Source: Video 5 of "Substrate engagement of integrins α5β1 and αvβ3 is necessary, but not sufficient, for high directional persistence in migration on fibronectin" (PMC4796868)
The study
The authors plate fibroblasts on surfaces coated with fibronectin (FN) or vitronectin (VN), two matrix proteins that bind different sets of integrins, and compare cell shape, adhesions, cytoskeleton and migration, with no gradient in the coating or the medium.

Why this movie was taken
It is part of the comparison of adhesion dynamics on the two coatings. The cells are REF52 rat fibroblasts stably expressing paxillin fused to yellow fluorescent protein; paxillin is a component of cell-substrate adhesions. Imaging is time-lapse TIRF, which shows only the part of the cell close to the glass. The display appears inverted, so dark marks are paxillin signal. Left panel: glass coated with FN; right panel: glass coated with VN. No drug treatment is mentioned. The first frame (0 min) is about 4 h after seeding; the printed clock runs to 60 min over 31 frames, so about 2 min per frame. Scale bars 10 µm.

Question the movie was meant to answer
Where and when do paxillin adhesions appear and change in cells on each coating, and how does this relate to movement of the cell edge and of the whole cell?

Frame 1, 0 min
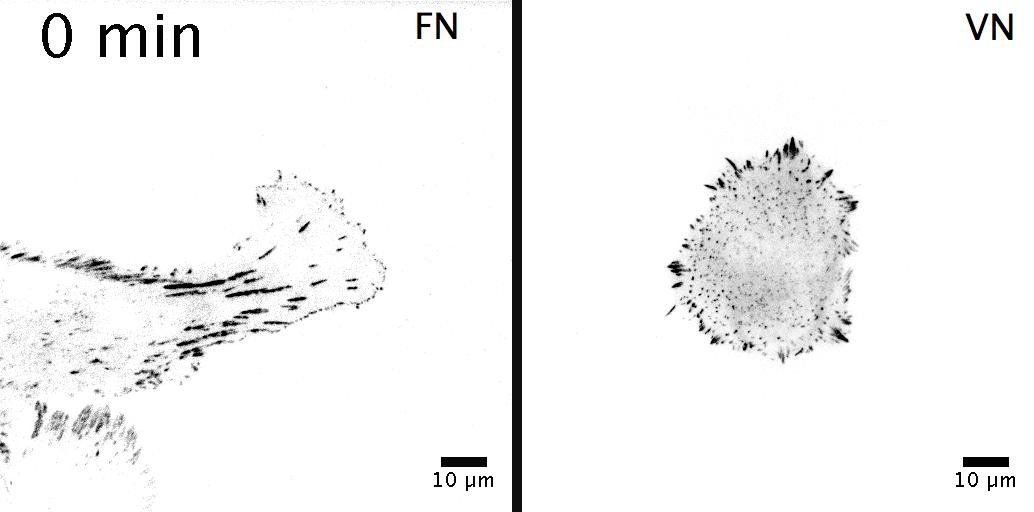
Fibroblasts hold the glass through integrins, whose cytoplasmic tails recruit paxillin, talin and vinculin and couple the matrix to actin. In migrating fibroblasts generally, actin polymerisation pushes the edge out, small nascent adhesions form just behind it, and those that come under actomyosin tension elongate into focal adhesions while others disassemble; traction on them moves the body. FN engages α5β1 as well as αv integrins, VN mainly αv integrins, so the movie asks whether the coating changes where adhesions form and whether the edge can advance, with no external gradient to supply direction.

About 4 h after seeding, the FN cell is already polarised in shape. Its fan-like lamella carries a thin rim of paxillin dots, probably nascent adhesions under a protruding edge, while longer adhesions behind lie along the cell axis, as expected if stress fibres pull on them that way. Part of a second cell lies alongside its lower flank, its own adhesions facing the first cell across a narrow gap.

The VN cell is spread but roughly round, with no evident front. Coarse, mostly radial adhesions cluster at points around its perimeter, suggesting tension in many directions, and small paxillin dots stud its underside; whether these are αvβ5-type contacts or something else, paxillin alone cannot say. Whether either edge is moving needs later frames.

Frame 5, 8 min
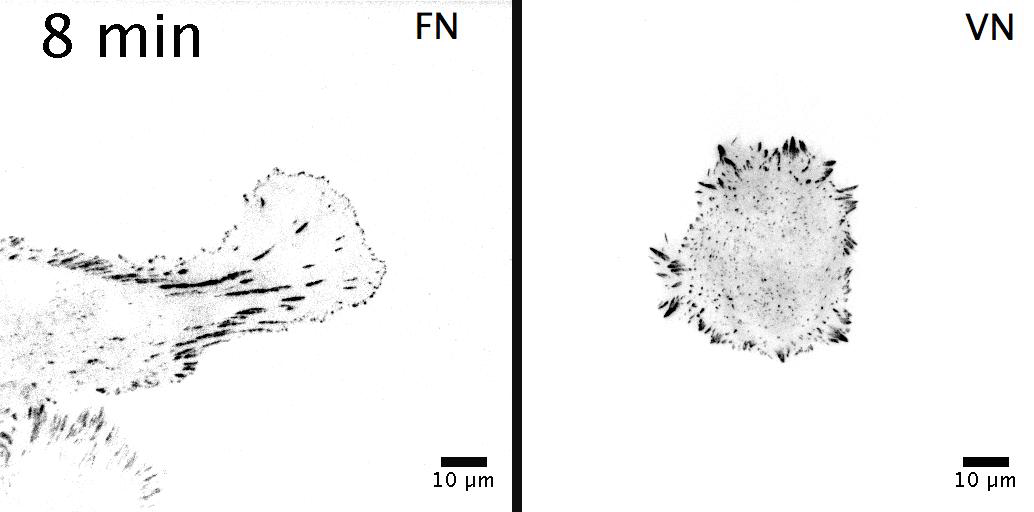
The VN cell extends its edge locally and anchors each extension quickly. Between 2 and 4 min, new radial paxillin streaks appear about 3-4 µm beyond the old margin at two sites on its left flank, next to existing clusters; over the next 4 min they thicken while older adhesions behind them stay put. Such narrow, radial sites suggest that actin spikes, perhaps filopodia, touch down and their adhesions mature under tension, although actin is not labelled. The opposite flank and the lower margin barely advance, so this is uneven spreading rather than established migration. Small dots persist beneath the body.

The FN cell adds small adhesions along a continuous rim. Its fan bulges sideways and new dots line the upper side of the neck, as expected for broad lamellipodial protrusion, yet the foremost edge hardly advances. The long axial adhesions largely persist, so the cell body is still held in place. This supports the rim dots being nascent adhesions.

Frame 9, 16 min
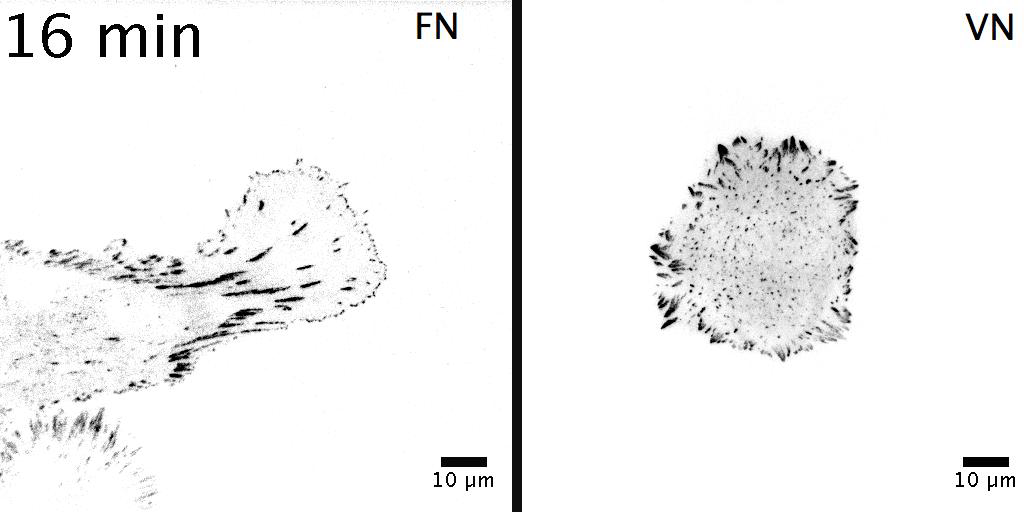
The VN cell consolidates its left flank instead of sending out a front. The two outposts anchored earlier thicken in place without moving further out, while new radial adhesions fill the margin above them, which advances about 2-3 µm, and by 12 min another streak lands about 4 µm out at the lower left. Probably actin pushes the membrane out between tethered points and tension then reinforces the new contacts. The opposite flank creeps out by only 1-2 µm. The dense cluster at the lower right corner breaks into fainter, finer streaks as the margin there draws in by about 1 µm, so adhesion turnover comes with slight local retraction.

The FN cell keeps probing along its sides. From about 14 min, short spikes of paxillin project from the fan's upper rim, which moves out 2-3 µm, and small dot-edged lobes bud from the neck, where protrusion is probably local. Behind these lobes, axial adhesions along the upper flank fade and fragment, consistent with local disassembly or lost tension. The foremost edge gains only about 1 µm. Inside the fan, adhesions keep their outer ends but lengthen toward the cell body by about 1 µm, consistent with maturation under load, so the cell remains anchored while its rim turns over.

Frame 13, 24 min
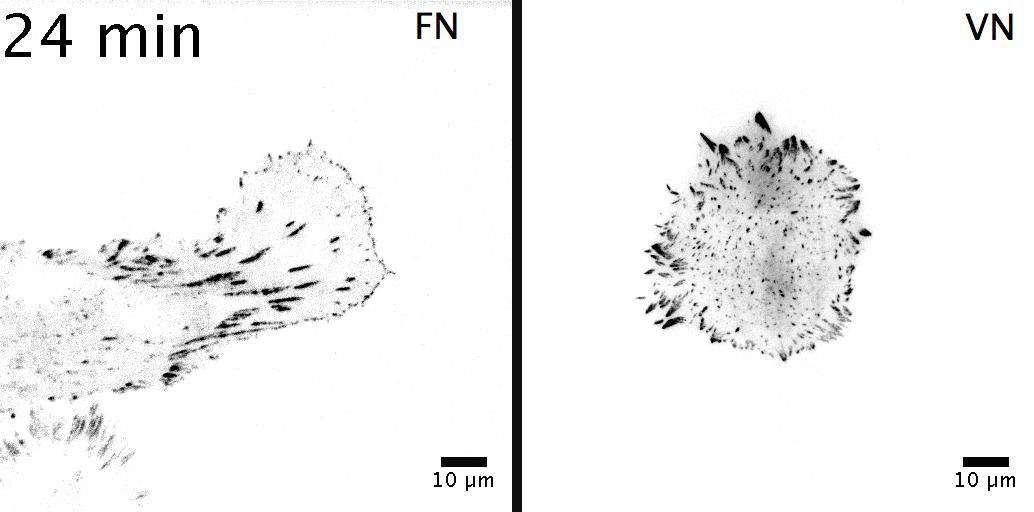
The VN cell anchors new outposts in several directions rather than advancing a front. By 18 min thin radial paxillin streaks touch down about 5 µm beyond the upper margin and closer in on the opposite flank, which had been nearly quiet; another follows at the upper left shoulder by 20 min. Each stays where it landed and thickens into a wedge within about 4-6 min, while faint signal fills in behind the upper ones. This strengthens the reading that spikes adhere first, then tension reinforces the contact and membrane probably spreads between anchors. Most older adhesions persist behind them, so the cell enlarges without translocating. Diffuse signal also rises under the body, perhaps because the membrane settles closer to the glass.

The FN cell pushes its fan's upper rim out by about 2-5 µm, carrying small, short-lived-looking dots and spikes, while the tip gains only a fine spike. Axial adhesions inside the fan stay fixed at the ends facing the rim but grow by 1-2 µm at the ends facing the body. Focal adhesions in other cells lengthen this way along actin bundles during retrograde flow (PMC3726642), so rearward actin pull is a likely cause, though actin is not labelled here. The cluster on the lower neck weakens, suggesting local release, but the body has not yet followed.

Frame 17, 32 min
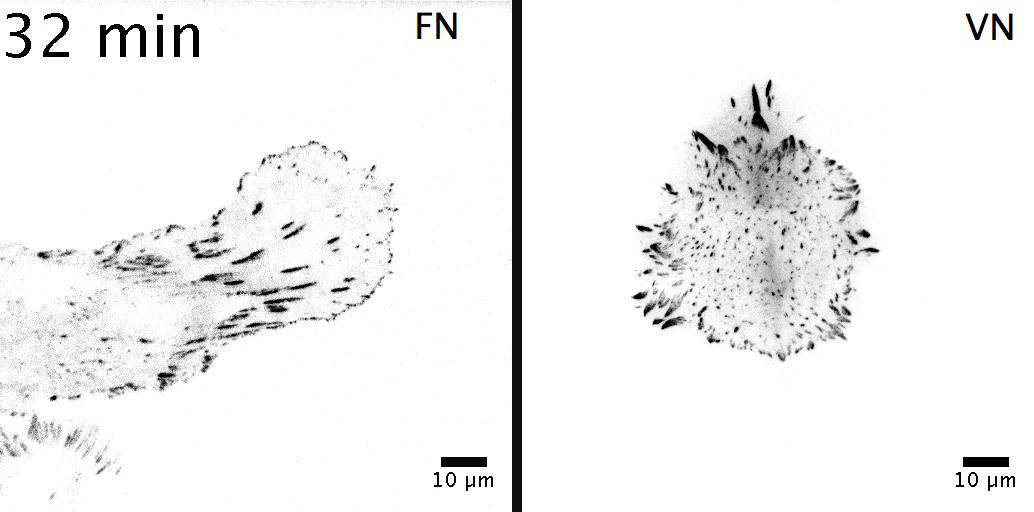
The FN cell now advances its leading side, which had lagged behind its upper rim. Between 24 and 32 min that side moves out about 3-5 µm, in successive portions rather than all at once, and a broad rim of small paxillin dots and short spikes reaches the level of the earlier lone tip spike. Much of the old rim signal is lost behind it, so most nascent contacts probably disassemble without maturing, but an arc of dots stays where the upper rim used to be. Axial adhesions in the fan extend another 1-2 µm toward the body while their outer ends shift by about 1 µm or less, as expected if actin drawn rearward loads them. A dot-edged lobe buds from the lower neck; protrusion still outruns any visible body movement. The neighbouring cell's adhesions fade and its margin withdraws.

The VN cell anchors a long step at its upper apex: a thin streak lands about 5 µm beyond the existing wedge by 26 min, flanking streaks join it by 28 min, and all then thicken in place. Faint signal spreads between them, probably membrane filling the gap. Outposts also form on both flanks, about 4 µm out on the one facing away from the earlier left-flank sites, while the lower margin stays put, so spreading is now biased upward but not yet translocation.

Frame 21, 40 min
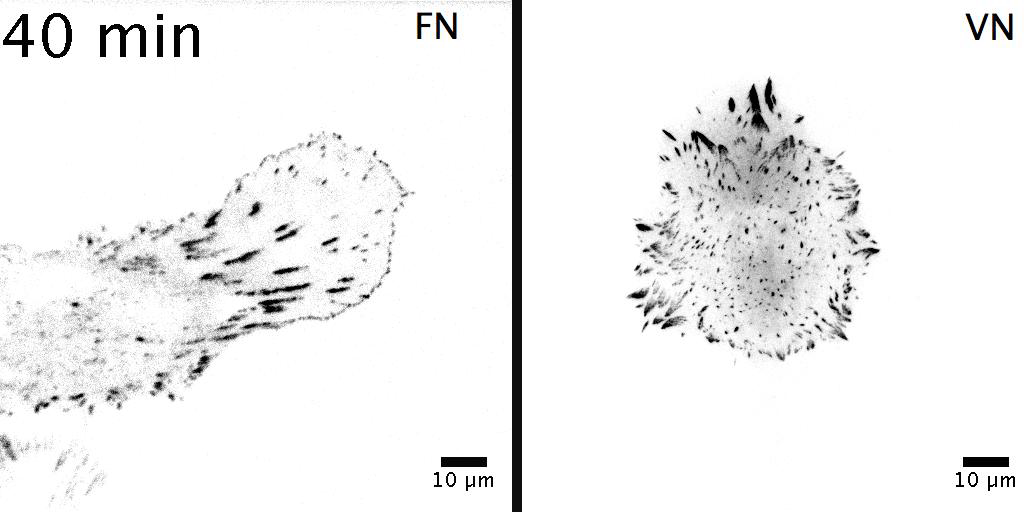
The VN cell reinforces its apex and then spreads sideways from it. The apical adhesions thicken without moving further out, while by 36 min fine streaks land about 4-5 µm outside the upper left shoulder and then strengthen, partly filling the gap above the left flank. Smaller radial contacts appear on the lower left and upper right. The lower margin, still until now, joins in: a small streak appears at its edge by 38 min and a thin one about 3 µm outside by 40 min, while the cluster at the lower right corner, which had faded, condenses again. The touch-down-then-reinforce pattern thus reaches every side, without translocation.

The FN cell narrows its advance to the fan's upper leading corner, which gains about 3-4 µm and ends in a spike, while the lower rim stays nearly still. Where fan meets neck, dots consolidate into a thicker adhesion, suggesting that a few contacts mature under tension. From 36 min, small dots also bud along both flanks of the neck and body, as upper-flank adhesions fade. Some older axial adhesions in the fan now slip toward the body at both ends, by about 1.5-2 µm, so the anchorage is yielding as the rim goes forward. The neighbour keeps losing adhesions at its nearest margin and withdrawing, which may free space, though contact between the cells is not visible.

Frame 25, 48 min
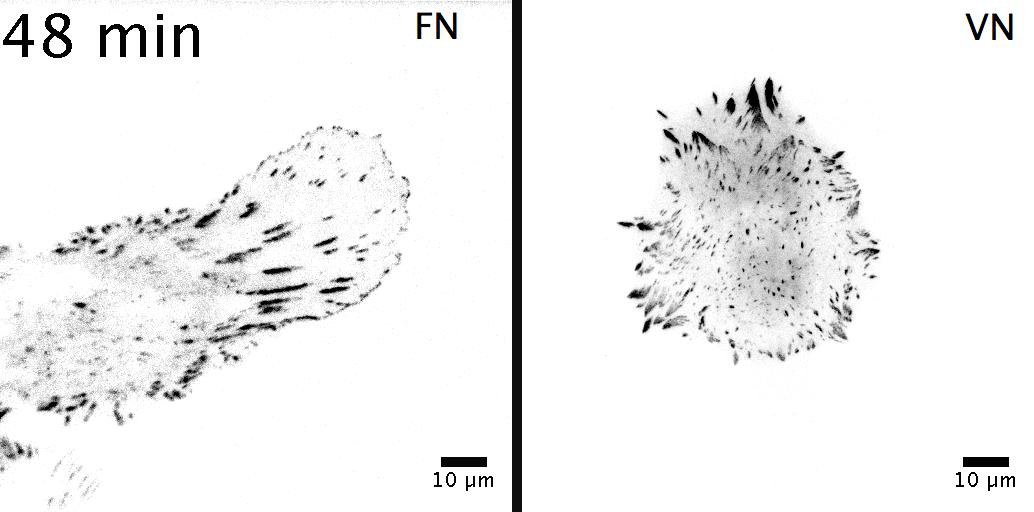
The FN cell fills in its leading side behind the spike it sent out earlier. The rim next to that spike advances about 2-3 µm until it is nearly level with it, and the spike itself is lost, so the protrusion broadens rather than lengthens. Along the upper flank of the neck and body, scattered dots become a dense row of thicker adhesions while those just inside fade, consistent with new contacts taking load as older ones disassemble. Short outward adhesions also form along the lower body, and a faint dot-edged lobe buds from the lower neck by 46-48 min. Axial adhesions in the fan keep lengthening and slipping toward the body, by about 2-3 µm at their inner ends and 1-2 µm at many outer ends, so traction probably drags contacts inward while new ones form nearer the rim. Body advance is not yet clear.

The VN cell repeats its touch-down pattern: a thin streak lands about 3-4 µm beyond the left-flank adhesion by 42 min, then thickens in place. The streak outside the lower margin thickens between 42 and 48 min, one at the upper right becomes a wedge, and a smaller one appears beyond the upper left shoulder by 46 min. The apex gains less than 1 µm, so the cell still spreads in isolated steps, probably under balanced tension, without translocating.

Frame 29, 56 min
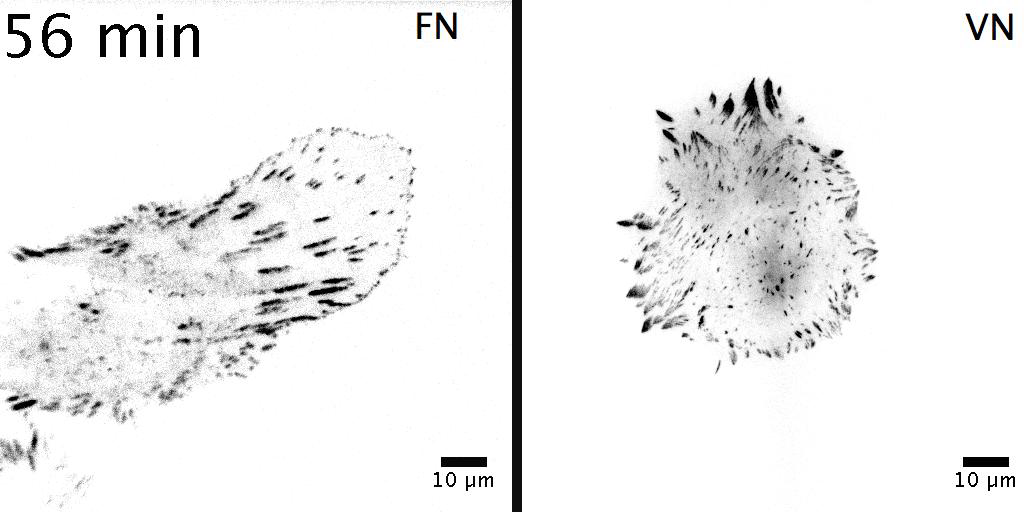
The FN cell now remodels its rear half while its front slows. At the trailing end of the upper flank, faint paxillin at 50 min condenses by 56 min into one long, thick adhesion, and strong adhesions at the lower rear shift a few µm toward the fan. This fits rear contacts sliding under contractile load, possibly the first sign of the body being pulled forward, though new assembly could look similar and most of the rear lies out of view. Older axial adhesions in the fan extend or slip the opposite way, toward the body, by another 1-3 µm, so contacts at the two ends converge, as contraction between them would produce. Adhesions along the lower body fade, yet the lower-neck lobe fills with dots and widens. The fan's foremost edge gains about 1 µm, and a notch at its upper corner fills in. The neighbour grows one new streak toward this cell, so its withdrawal is not uniform.

The VN cell thickens its shoulder adhesions in place and, by 54 min, touches down a second thin streak beyond its lower margin, outside the one anchored earlier. Meanwhile the dense cluster at the lower right corner breaks up from about 50 min and the margin there draws in by about 2 µm while adhesions just inside thicken. Spreading remains multidirectional, but one corner now retracts.

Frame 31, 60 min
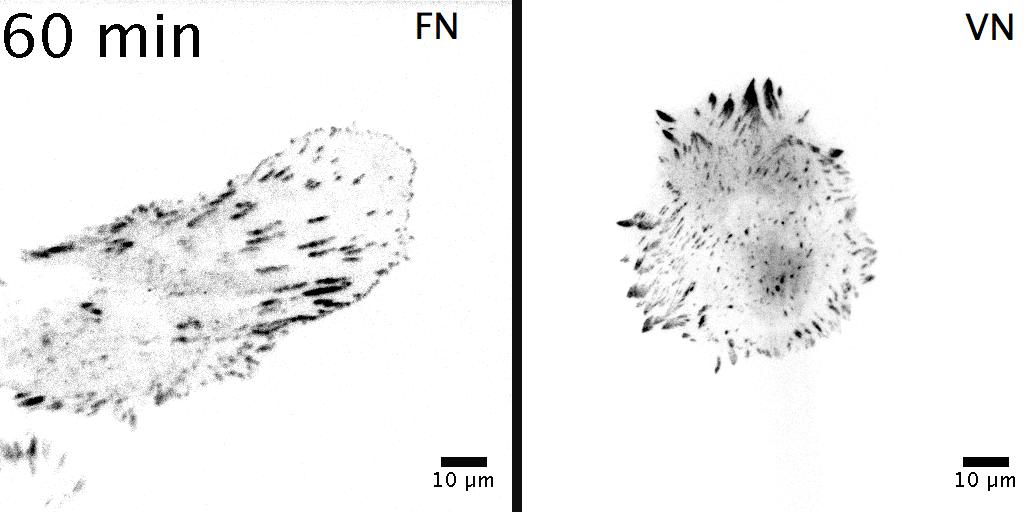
The FN cell probably continues drawing its rear forward, with more of the shift at the back than at the front. The trailing end of the long upper-flank adhesion moves about 2-3 µm toward the fan over 4 min, and the strong lower-rear adhesion shifts in the same direction by about 1-2 µm. The small pair inside the body moves only about 0.5 µm that way, while inner ends of axial adhesions in the fan move up to about 1 µm the opposite way, so this is not drift of the whole field. This favours contraction, with rear contacts sliding or disassembling at their trailing ends, although paxillin alone cannot separate the two. The fan gains less than 1 µm. The lower-neck lobe's dots thicken as the older row behind it fades. Retraction is therefore local, and full translocation is not shown.

The VN cell thickens the outer lower-margin streak in place and adds a faint one between apex and upper right shoulder, while its lower right corner draws in by nearly another 1 µm. Over the hour it has enlarged by roughly two thirds through scattered anchors, most of them persistent, without a sustained front, whereas the FN cell kept a polarised, dot-lined fan.

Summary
Fibroblasts move by pushing out their edge with actin, gripping the matrix through integrin adhesions containing paxillin, and pulling on or releasing those grips; only paxillin is seen here. The FN cell kept a polarised fan throughout. Its continuous rim of small, mostly transient paxillin dots pushed outward along the upper side (8-24 min), then along the leading side (24-32 min) and at the upper leading corner (32-40 min), and slowed after 48 min. The foremost reach grew only about 6-7 µm, but the upper leading corner advanced roughly 15 µm while the lower rim stayed still, so the fan turned as it grew. Axial adhesions inside the fan did not simply hold: they lengthened from about 2-4 µm to 7-9 µm, first at their body-facing ends, and from about 32 min many slipped toward the body at both ends. Dot-lined protrusions also widened the neck. Rear adhesions shifted a few µm toward the fan only from about 50 min, probably under contractile load.

The VN cell anchored isolated radial streaks up to about 5 µm beyond its margin: left flank (2-4 min), upper margin and opposite flank (18 min), apex (26 min), shoulder (36 min), lower margin (about 40 and 54 min). Most thickened where they landed, with signal filling in between. Its footprint grew by roughly two thirds, mainly toward the apex and left flank, without clear translocation; only the lower right corner lost its adhesion cluster and drew in, by about 3 µm after 48 min.

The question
The movie answers this partly. On FN, small adhesions form continuously just behind a broad edge and most vanish as it advances (0, 16, 32 and 48 min); advance comes in bouts, and a few contacts left behind mature and grow toward the body. On VN, adhesions appear at discrete points ahead of the margin, most persist and enlarge, and the edge fills in between them (0, 32, 48 and 60 min). Adhesion pattern and edge movement are thus linked in both cells. The link to whole-cell movement is weak: the FN rear is mostly out of view and shifts only late, and the VN cell mainly spreads. One main cell per coating cannot establish a coating effect.

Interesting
First, the FN cell's fan adhesions travel against the direction of protrusion, while rear adhesions move toward the fan. Inner ends move at about 0.2-0.3 µm/min between 24 and 56 min, somewhat faster than the typical focal adhesion elongation of about 0.15 µm/min reported in U2OS cells (PMC3726642). The opposite motions are clear and rule out field drift; contraction between the two ends is the likely but untested cause. Image actin and paxillin together with traction force, before and after mild myosin inhibition.

Second, the VN underside dots change from many fine ones at 0 min to fewer, coarser ones by 60 min, most obvious in a central patch, while elongated streaks occupy the left side. Dot number falls mainly after about 36 min. Dots may be lost, converted into streaks or lifted from the glass; the last frame is slightly soft, but the fall begins earlier. In other cells FN opposes αvβ5 reticular adhesions at clathrin lattices through α5β1 (PMC10225744), so imaging actin, β5 integrin and clathrin with a membrane TIRF marker would help.

Third, the neighbour loses adhesions and withdraws as the FN cell's lower margin gains outward adhesions and its narrow neck broadens. Contact-dependent repulsion is possible, but confidence is low because no contact is visible and one new neighbour streak grew toward this cell. Compare isolated and paired cells using a membrane label.

